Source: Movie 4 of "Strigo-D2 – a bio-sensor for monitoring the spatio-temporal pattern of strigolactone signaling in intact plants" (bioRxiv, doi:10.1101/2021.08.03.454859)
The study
The authors built a genetically encoded ratiometric sensor for signaling by strigolactones (plant hormones) and tested it in intact Arabidopsis thaliana seedlings, in several organs and cell types.

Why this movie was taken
It is part of a comparison of tissues given the strigolactone (+)-5-deoxystrigol ((+)-5DS; 0.5 µM in the matching figure). It shows the root tip of a 4-day-old seedling; the text cites it for the elongation and meristematic zones, whose borders are not marked. Green: mVenus fused to the D2 domain of SMXL6, a protein that the pathway targets for degradation. Magenta: nuclear mCherry, the reference. Both are driven by the 35S promoter; the mVenus/mCherry ratio is the readout, designed to be lower when signaling is higher. Single panel, confocal; per the methods, z-stacks (5 µm steps) were shown as maximum projections. The 0 min image was taken before (+)-5DS was added. 9 frames, 0 to 80 min, so about 10 min apart if evenly spaced. Scale bar 50 µm.

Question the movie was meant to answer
Does the sensor signal in root tip nuclei change after (+)-5DS is added, and if so when and where?

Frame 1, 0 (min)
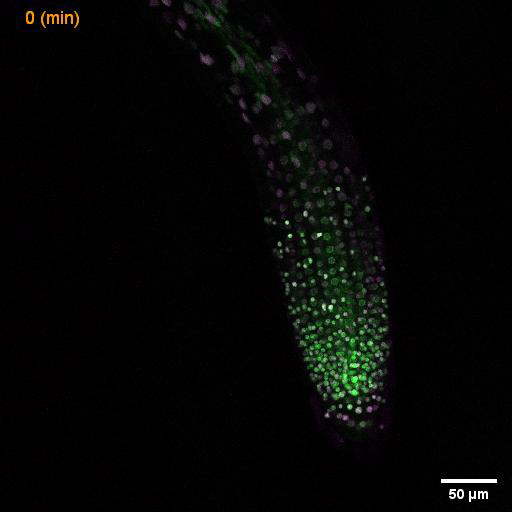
This root tip adds new cells in a meristem behind the root cap, and shootward the cells lengthen and their nuclei spread apart. From other work, strigolactone binds the receptor D14, which hydrolyses it and joins the F-box protein MAX2. That SCF complex ubiquitinates SMXL6 and its relatives, and the proteasome destroys these repressors. The D2 domain makes mVenus subject to this degradation, while mCherry reports how strongly each cell expresses the construct. The experiment asks which cells can perceive added (+)-5DS and degrade the sensor, and how fast.

Before hormone, the sensor is intact: mVenus-D2 accumulates with mCherry in most nuclei. It is strongest relative to mCherry in the crowded inner meristem just behind the cap, whereas several cap nuclei and many in the older, more widely spaced tissue lean toward mCherry. This gradient could mean less endogenous signaling in the meristem. However, mCherry generally matures more slowly than mVenus, so young, dividing cells could have a high ratio for that reason alone. The streaky mVenus-channel signal along the central, probably vascular, tissue of the older root is not clearly nuclear and may include autofluorescence. Each region is therefore best compared with its own starting ratio.

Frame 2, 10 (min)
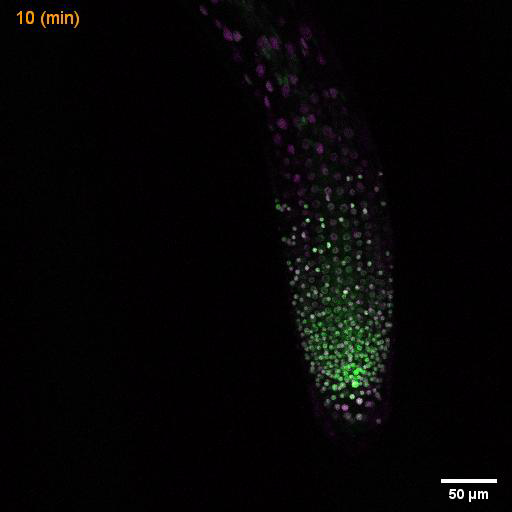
Ten minutes into the movie, after (+)-5DS was added, cells in the older part of the root appear to be destroying the sensor. Their widely spaced nuclei now lean toward mCherry, and mVenus-D2 relative to mCherry has fallen by roughly 40%, though most still hold some sensor. Because mCherry persists in these nuclei, reduced expression or dilution by growth would not readily explain the shift, whereas D14–MAX2-driven degradation would. Several cap nuclei also lean further toward mCherry, and the outer and shootward meristem may have begun a smaller decline. In other work, SCF-MAX2 marks SMXL6-type repressors for rapid destruction by the proteasome (PMC9073322), so the speed is plausible.

The inner meristem behind the cap keeps strong mVenus, with no clear loss there, which also argues against uniform mVenus bleaching. Meristem cells probably have less active D14 or MAX2, or receive the hormone later; the movie cannot separate these. The streaky central signal in the older root has also faded, but the root has shifted by about 8 µm and lies differently, so a change in the imaged depth could contribute. Later frames must show the nuclear drop persists.

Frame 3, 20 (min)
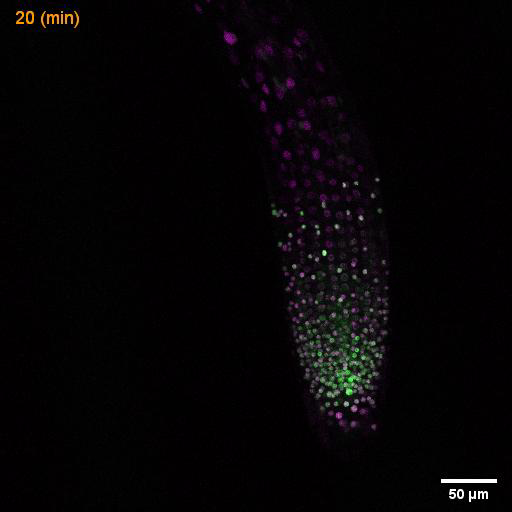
The older root cells have now destroyed most of their sensor. Nuclei there that still held some mVenus-D2 at 10 min have lost more than half of it relative to mCherry, the steepest fall in any tissue in this interval, so their early drop was not a passing focus effect.

The response has also reached the younger tissue. Cells in the meristem are degrading mVenus-D2, and many outer nuclei and several cap nuclei now lean toward mCherry. The inner meristem has lost sensor too, though a small group just behind the cap stays brightest. This weakens the earlier idea that the meristem does not respond: its cells look slower rather than insensitive. Outer and inner meristem nuclei have each lost about a fifth to a quarter of their mVenus relative to mCherry, so the outer ones turn mCherry-rich first because they began with less sensor. That gives no sign of (+)-5DS seeping inward from the surface, and the slower loss compared with the older root fits weaker D14–MAX2 activity or a later start.

Scattered small, compact nuclei between the meristem and the older root still keep mVenus beside neighbours that have lost it. They are possibly lateral root cap cells, so position along the root alone does not set the response.

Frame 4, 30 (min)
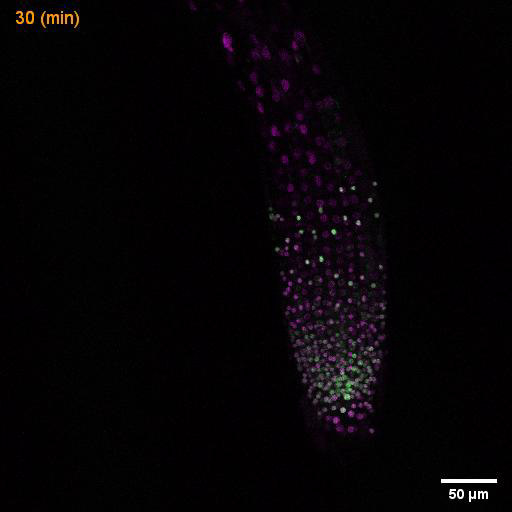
Sensor destruction is now conspicuous through the meristem itself. In its shootward half, many nuclei that carried both reporters at 20 min now show mainly mCherry, and the hazy mVenus along the centre has faded. The cap nuclei at the tip have also shifted further toward mCherry, so the tissue still rich in mVenus has shrunk from both ends to a small inner group just behind the cap, itself dimmer than before.

This need not be a signal travelling from cell to cell. Meristem nuclei with more and with less sensor each lose about a quarter of their mVenus relative to mCherry over this interval, and the inner ones lose at least as large a share as the outer ones. The shrinking bright patch therefore largely reflects how much each cell had at the start, and slow penetration inward is not supported. Starting level alone does not explain why the whole meristem lags the older root, which lost a far larger share in 20 min; slower degradation, a later start or a saturated degradation machinery could.

The scattered compact nuclei shootward of the meristem still keep mVenus. If they are lateral root cap cells at the surface, poor hormone access is an unlikely reason, so they probably have little D14–MAX2 activity. Their persistence also argues against general bleaching of mVenus.

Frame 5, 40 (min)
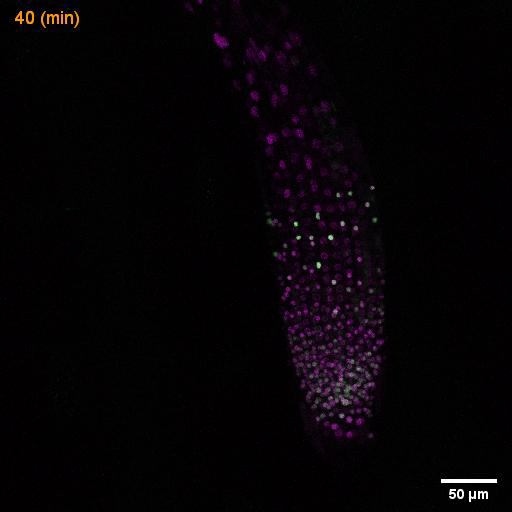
The inner meristem cells are now clearly degrading the sensor as well. The small group just behind the cap, the last tissue in which mVenus-D2 outweighed mCherry, has dropped to an even balance or below, and many meristem nuclei around and shootward of it have moved further toward mCherry. These cells therefore have a working route for destroying the D2 domain, presumably D14–MAX2, and differ from the older root in how fast it runs. Meristem nuclei lose roughly a quarter to a third of their mVenus relative to mCherry in 10 min, whereas the older root lost more than half in its fastest 10 min. With simple turnover, a higher starting level or faster synthesis would not slow this proportional fall, so weaker or later-starting degradation is likelier. In other work, the D2 domain is degraded only when full-length SMXL proteins are present too (PMC12184505), so the cells' own SMXL supply is another possible limit.

The older root changes little now, its nuclei already showing mainly mCherry. Degradation there has probably come close to balancing 35S-driven synthesis, though mVenus may simply be too dim to follow.

Several of the scattered compact nuclei still hold strong mVenus in this same frame. A general loss of mVenus fluorescence should have dimmed them too, so the meristem's decline is better explained by cell-dependent degradation.

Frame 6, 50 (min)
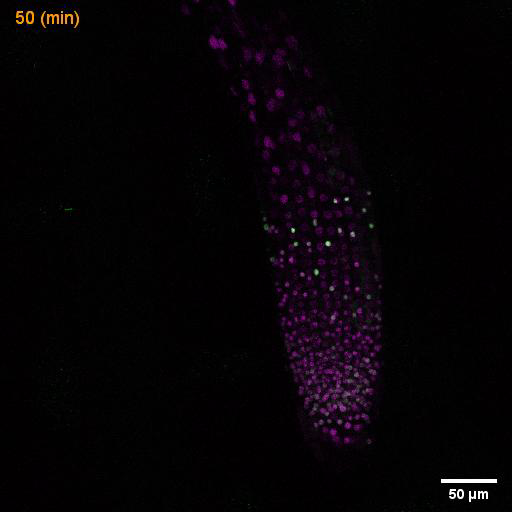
The inner meristem cells are still losing sensor, so the slowest tissue is heading toward the state the older root reached earlier. Several nuclei just behind the cap that were near balance between the two reporters at 40 min now lean clearly toward mCherry. The visible step is smaller than before because less sensor is left, but its share has not shrunk: meristem nuclei lose a further quarter to third of their mVenus relative to mCherry. The change is uneven, as other nuclei beside them stay mixed. These cells may differ in how fast they remake the 35S-driven sensor, or in D14–MAX2 activity.

The compact nuclei shootward of the meristem can be matched one by one to those at 40 min, and the strongest still hold mVenus-D2. Some small nuclei on their tipward side are now losing it. The lag of the shootward ones looks more like weak sensitivity than brief delay.

The cap and meristem have moved tipward together by about 5 µm, while the oldest nuclei moved less. The cells between them are probably elongating, which would mean the root is still growing, though slight tilting could contribute.

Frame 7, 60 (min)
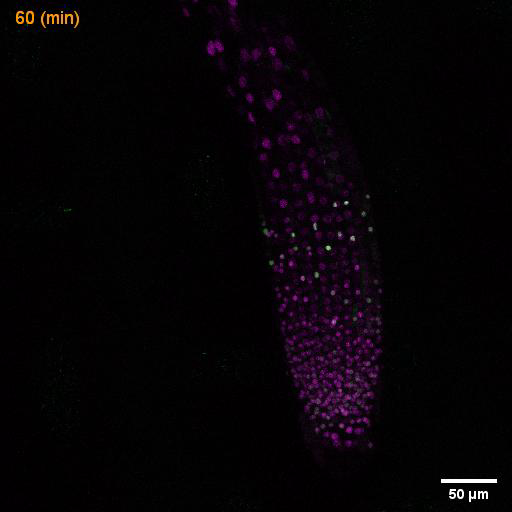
The meristem cells keep losing mVenus-D2. Most nuclei in the shootward meristem are mCherry-dominated, and just behind the cap the mixed nuclei are fewer, leaving a thin scatter beside neighbours that have shifted. The step looks small because little sensor is left: nuclei nearer the cap still lose about a fifth to a quarter of their mVenus relative to mCherry, so degradation there has not yet come into balance with 35S-driven synthesis. The shootward meristem changes less and may be closer to that balance. The older root is essentially unchanged, with no sign of sensor recovery, so signaling probably remains active there.

The compact nuclei shootward of the meristem mostly hold their ratio, and the brightest keeps its signal. A few are dimmer than at 50 min, but mVenus and mCherry have fallen together in them, which fits a small change in depth or focus better than sensor degradation. Some on the tipward side do lean further toward mCherry, so the small nuclei are not all alike: those nearest the meristem seem to respond late, while the shootward ones still look weakly sensitive.

The compact nuclei and meristem have shifted tipward by a similar few micrometres, so any elongation would lie mainly in the older tissue behind them; drift could explain much of the shift.

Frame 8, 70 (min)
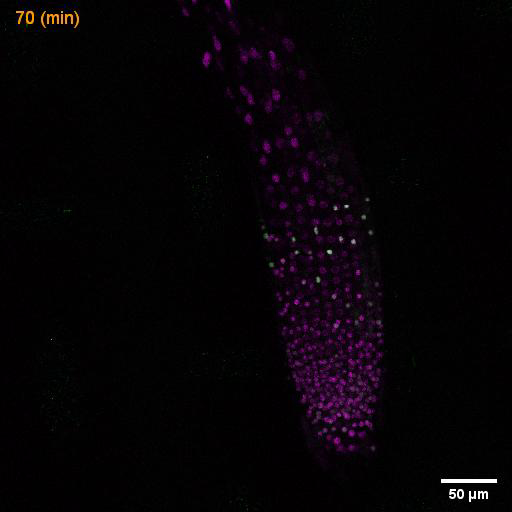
The meristem cells continue to clear mVenus-D2, and where they do so is narrowing. Nuclei near the cap lose about another fifth of their mVenus relative to mCherry, while the shootward meristem has stopped changing. Most nuclei behind the cap are now mCherry-dominated, with only a sparse set of mixed nuclei left, mainly in the cap and inner meristem. In the shootward meristem, degradation is therefore probably close to balancing 35S-driven synthesis, with somewhat more sensor left than in the older root. The older root shows no recovery of sensor, so its cells are probably still signaling.

The compact nuclei shootward of the meristem keep strong mVenus, and the brightest persist in place with little change in their balance of reporters. A neighbour has turned more mCherry-rich, so late responses remain possible in individual cells. Most of the shootward ones still appear weakly sensitive after more than an hour.

Nuclei from the mid older root to the cap have moved tipward together by roughly 3–4 µm, while some of the oldest barely moved. That fits continued elongation of the older tissue, though tilting could contribute.

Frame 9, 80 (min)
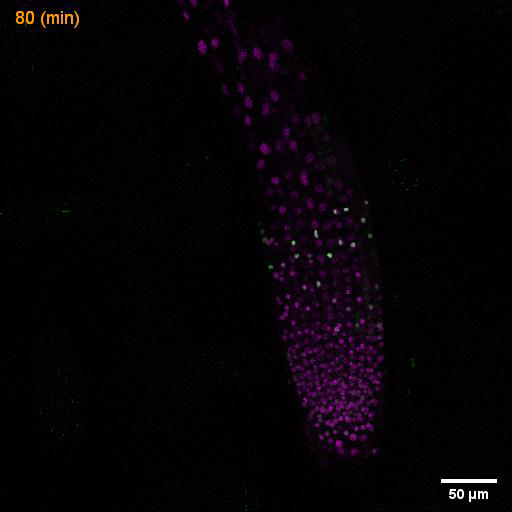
The meristem cells have almost stopped losing mVenus-D2. Nuclei behind the cap are now nearly uniformly mCherry-dominated, with a few mixed ones left mainly where cap meets meristem, and their balance of reporters is close to that at 70 min. They retain about a seventh of their starting mVenus relative to mCherry, still more than the older root shows, so degradation has probably come into balance with 35S-driven synthesis at a higher residual level, although signals this weak are hard to compare. The older root shows no sensor recovery, so its cells are probably still signaling 80 min into the movie. Across the movie, then, the older tissue lost most of its sensor within 20 min and the inner meristem over the following hour, although without an untreated root the movie alone cannot assign all of this decline to (+)-5DS.

The compact nuclei persist almost one for one, and the brightest keeps about the same balance of reporters it had an hour ago. They may be lateral root cap cells, whose shootward end dies as the epidermis beneath starts to elongate (PMC7615778). In that work, cell death releases nuclear reporters abruptly into the cytosol, so compact nuclei that retain both have probably not reached that step. Low D14–MAX2 activity, or protein turnover that wanes before death, would fit better than cells already dying.

The meristem has moved tipward by about 3 µm while the oldest nuclei stayed or shifted slightly shootward, which supports continued elongation between them.

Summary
Strigolactone bound to D14 recruits the MAX2 F-box complex, which marks SMXL6-type repressors for destruction by the proteasome. mVenus-D2 is built to share that fate, while nuclear mCherry reports expression. At 0 min, before hormone, most nuclei carried both reporters, with relative mVenus highest in the inner meristem and lower in the older root and parts of the cap. By 10 min the older root had lost roughly 40% of its mVenus relative to mCherry, and by 20 min most of it. The meristem fell more slowly, by about a fifth to a third per 10 min, so the mVenus-rich tissue shrank to an inner group behind the cap at 30 min, which reached an even balance or below at 40 min and was mostly mCherry-dominated by 60 min. Loss ended in the shootward meristem at about 60 min and nearer the cap at about 70 min, probably as degradation approached the rate of new synthesis. No recovery appeared. Scattered compact nuclei shootward of the meristem kept mVenus throughout. The order probably reflects slower or later-starting degradation in the meristem, with different starting levels shaping which nuclei turn first, rather than a travelling signal.

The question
Partly. The mVenus/mCherry balance falls in most root tip nuclei after (+)-5DS is added: in the older root mainly between 0 and 20 min, in the cap from 10 min, and across the meristem mainly between 10 and 70 min, with little further change at 80 min. The 0, 10, 20, 40 and 80 min frames show this best. Persisting mCherry and the bright compact nuclei argue against general signal loss or uniform bleaching. Another root among the paper's movies, imaged every 2.5 min, loses mVenus in a similar order but more slowly, with the meristem still bright after 40 min; heavier imaging alone evidently does not empty it. The movie has no untreated root, no receptor mutant and only one pre-treatment frame, so it cannot prove that hormone signaling caused the whole decline. Zone borders are unmarked, and ratios read from a display-scaled, compressed projection are only relative.

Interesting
First, the compact nuclei keep mVenus beside responding neighbours for 80 min, whereas small nuclei on their tipward side respond late. They may be lateral root cap cells with weak D14–MAX2 activity or waning protein turnover; because they retain nuclear reporters, they have probably not yet died (PMC7615778). Another root in the study has similar bright nuclei, mostly along its flanks. The persistence is clear but the identity is a guess; cell-type and death markers, with a proteasome reporter, would test it.

Second, the meristem loses sensor at a slower proportional rate than the older root, and its inner and outer nuclei lose similar shares. Higher starting level or faster synthesis alone would not slow the proportional fall, and slow inward penetration is not supported. Weaker D14–MAX2 activity, saturated degradation, a limiting supply of native SMXL partners or delayed hormone arrival along the root remain. Following D14 and a fluorescent strigolactone, and blocking synthesis with cycloheximide, would separate them.

Third, from 10 to 80 min the meristem and compact nuclei moved tipward by roughly 30 µm, while the oldest nuclei in view moved about 10 µm or less. The older tissue probably kept elongating during signaling. Tipward movement slowed from about 5–6 µm per 10 min before 50 min to about 3–4 µm afterward, though drift and tilt limit confidence. Tracking nuclei in three dimensions in treated, mock-treated and d14 roots would test whether the hormone matters.

